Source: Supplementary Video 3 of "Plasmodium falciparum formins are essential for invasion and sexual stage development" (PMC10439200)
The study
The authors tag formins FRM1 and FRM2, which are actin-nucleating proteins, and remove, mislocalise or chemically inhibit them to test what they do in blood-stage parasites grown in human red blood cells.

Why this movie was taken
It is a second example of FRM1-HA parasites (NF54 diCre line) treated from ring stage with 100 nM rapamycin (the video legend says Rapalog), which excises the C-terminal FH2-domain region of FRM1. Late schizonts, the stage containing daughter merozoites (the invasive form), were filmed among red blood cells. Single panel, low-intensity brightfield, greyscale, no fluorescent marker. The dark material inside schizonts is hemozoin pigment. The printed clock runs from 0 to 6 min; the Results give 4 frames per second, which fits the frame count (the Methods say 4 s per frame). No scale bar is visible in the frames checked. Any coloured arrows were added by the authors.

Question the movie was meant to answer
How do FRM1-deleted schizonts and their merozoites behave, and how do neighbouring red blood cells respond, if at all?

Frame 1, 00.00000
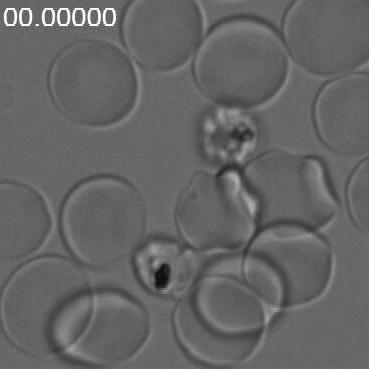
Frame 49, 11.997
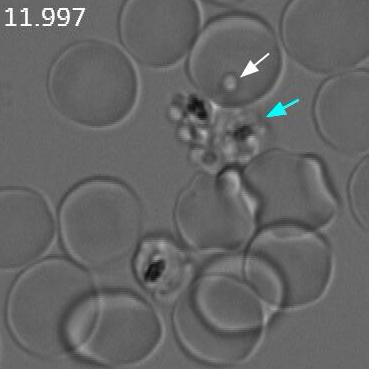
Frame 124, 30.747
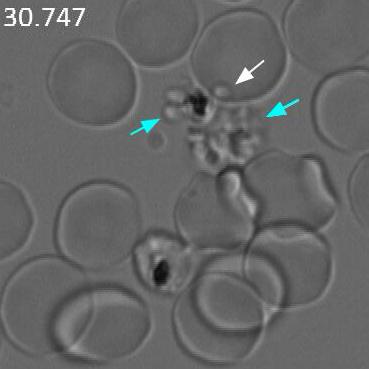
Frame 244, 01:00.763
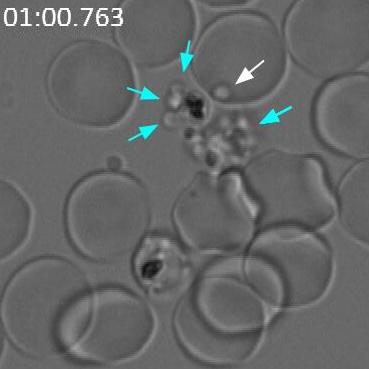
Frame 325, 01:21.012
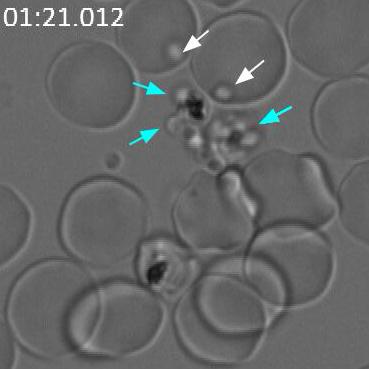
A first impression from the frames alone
The rosette left after rupture sits where the pigment was before egress, while a denser pigment mass appears beside it: possibly two parasites, or only part of the schizont opened. Seen: at 0:00 and 10.5 s the compact schizont has an off-centre dark mass. At 12 s a similar dark centre, ringed by daughters, lies in nearly the same place, and a much denser pigment mass has appeared about a rosette radius away, next to the upper red cell. The rosette stays about as wide as the original schizont for nearly 6 min, while the dense body loses its few daughters by 2:24. Known: a single schizont normally gathers its hemozoin in one residual body, and doubly infected red cells occur. Inference: the red cell may have held two parasites with only one fully releasing, or one schizont may have split into a released part and a part still held in membrane. This matters because the persistent cluster is otherwise read as a dispersal defect of released merozoites. Against it, the rosette centre looks paler later and some daughters do leave the rosette, so shadow between packed merozoites remains possible.

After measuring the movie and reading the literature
Leftover parasite cluster sits apart from pigment body
In one of two films of malaria parasites lacking the protein FRM1, most daughters left after the cell bursts sit in a knot beside the single black pigment body rather than around it; one parasite whose daughters failed to separate is likelier than two parasites, but brightfield cannot settle it.

The tests that would decide this were not possible: polarised light, membrane markers, a nuclear count, or frames 44-45, when the pigment body appears. What follows is one egress event.

A malaria parasite packs its waste pigment into one body and its daughters burst out around it. In this FRM1-deleted schizont the first reader saw a black body appear beside the lasting rosette of daughters, while a dark centre stayed where the original had been, and asked whether there were two parasites.

The geometry is real. The dark mass keeps its place through frame 43; by frame 46, 0.75 s later, a darker body stands up and to the left with its own daughters, and the rosette has a core in the old position.

Three measurements favour one parasite. Only one body stays pigment-dark: it never drops below 64 levels in 466 frames, while the rosette never reaches 64 in 381 frames after frame 300. When it appears, the region does not darken overall, although a bare pigment ball in Video 1 adds 5,000-17,000 units. And the old mass changes shape at rupture.

Three measurements go the other way. Nothing as dark was visible before rupture, whereas Video 1's pigment was equally dark before and after. The early core is larger than in any of 373 later windows, so it may have held some pigment at first. And in Video 1 egress itself moves the light sum by up to 8,000-9,000 units, so the budget is support, not proof. I give one parasite about 60%, two parasites or stacked cells 23%, a membrane-held rosette 12%, an outside cell 5%.

The arrangement is seen in 1 of 2 FRM1-deleted movies and not in the control: Video 2 keeps pigment amid its attached daughters, and Video 1 ends with a bare ball.

The paper says daughters stay anchored to the hemozoin-containing residual body for tens of seconds and marks this rosette as an example. Here the daughters on the pigment leave by about 2:24, while the rosette, some 4 um away, lasts to 6:00. Fig. 2, Fig. 6 and Supplementary Fig. 2 do not show egress pigment.

Undispersed clusters are known after loss of PfMOP, actin-1, FRM2 and LCAT; PfMOP daughters can also stick to each other off the residual body. What remains new is one event in which the main cluster sits off the pigment. The cause, the tether and any role of FRM1 are untested.

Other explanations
A. Two parasites in one red cell, or two stacked cells, one staying packed (about 23%). For: core in the same place, larger and darker early than nearly all later gaps; rosette about as wide as the former cell (about 55 against 62-66 px, read); dense body has its own daughters. Against: no lasting second pigment body; no net darkening. Not tested: nuclei or pigment foci per cell.
B. One schizont with the rosette still inside a membrane (about 12%; could also be the tether above). For: frame-to-frame change in the core is unchanged by rupture (6.5 before, 5.4-7.6 after; quiet red-cell field 1.7-1.9 in most windows). Against: daughters appear to leave, and no sharp rim was found. The motion and rim tests cannot separate enclosure from tethering.
C. Pigment and daughters from another cell outside the plane (about 5%). Against: no such cell visible; appearance coincides with rupture; no net darkening.
D. Fading of a real pigment core by rotation or defocus of the rosette cannot be excluded, and would strengthen A.

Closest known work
Nearest: PMC4853479 (opened), PfMOP knockdown: 15 of 16 ruptures aberrant, a cluster stays on the residual body and some freed merozoites stay attached to each other. Same: knot of daughters after rupture. Differs: other gene; main cluster is on the residual body.
PMC5557482 (opened), actin-1 knockout: merozoites conjoined to each other and to the central food vacuole.
PMC6688858 (opened), FRM2 knockout: conjoined merozoites around the food vacuole.
PMC10325081 (opened), LCAT-null: clumped merozoites after red-cell rupture.
PMC10439200 (opened): source.
Left as new: one FRM1-deleted event in which the main lasting cluster sits off the pigment body.

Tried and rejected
Darkness threshold alone as a pigment test: late gaps reach 58 and real pigment can read 56. Light budget as strict proof: a bare pigment ball passes as positive control, but the in-cell pigment of Video 1 gives net near zero over 55-65 px because bright daughters offset it, and egress shifts the sum by up to 8,000-9,000; residual haemoglobin (whole red cell 20,000-33,000) and the turning lower schizont (about 10,000) add uncertainty. Right-side rim profile and motion as tests of a membrane: inconclusive. Tracking Video 1's pigment through frames 25-97: tracker probably lost it. Merozoite counting to test for two broods: not attempted, daughters overlap.

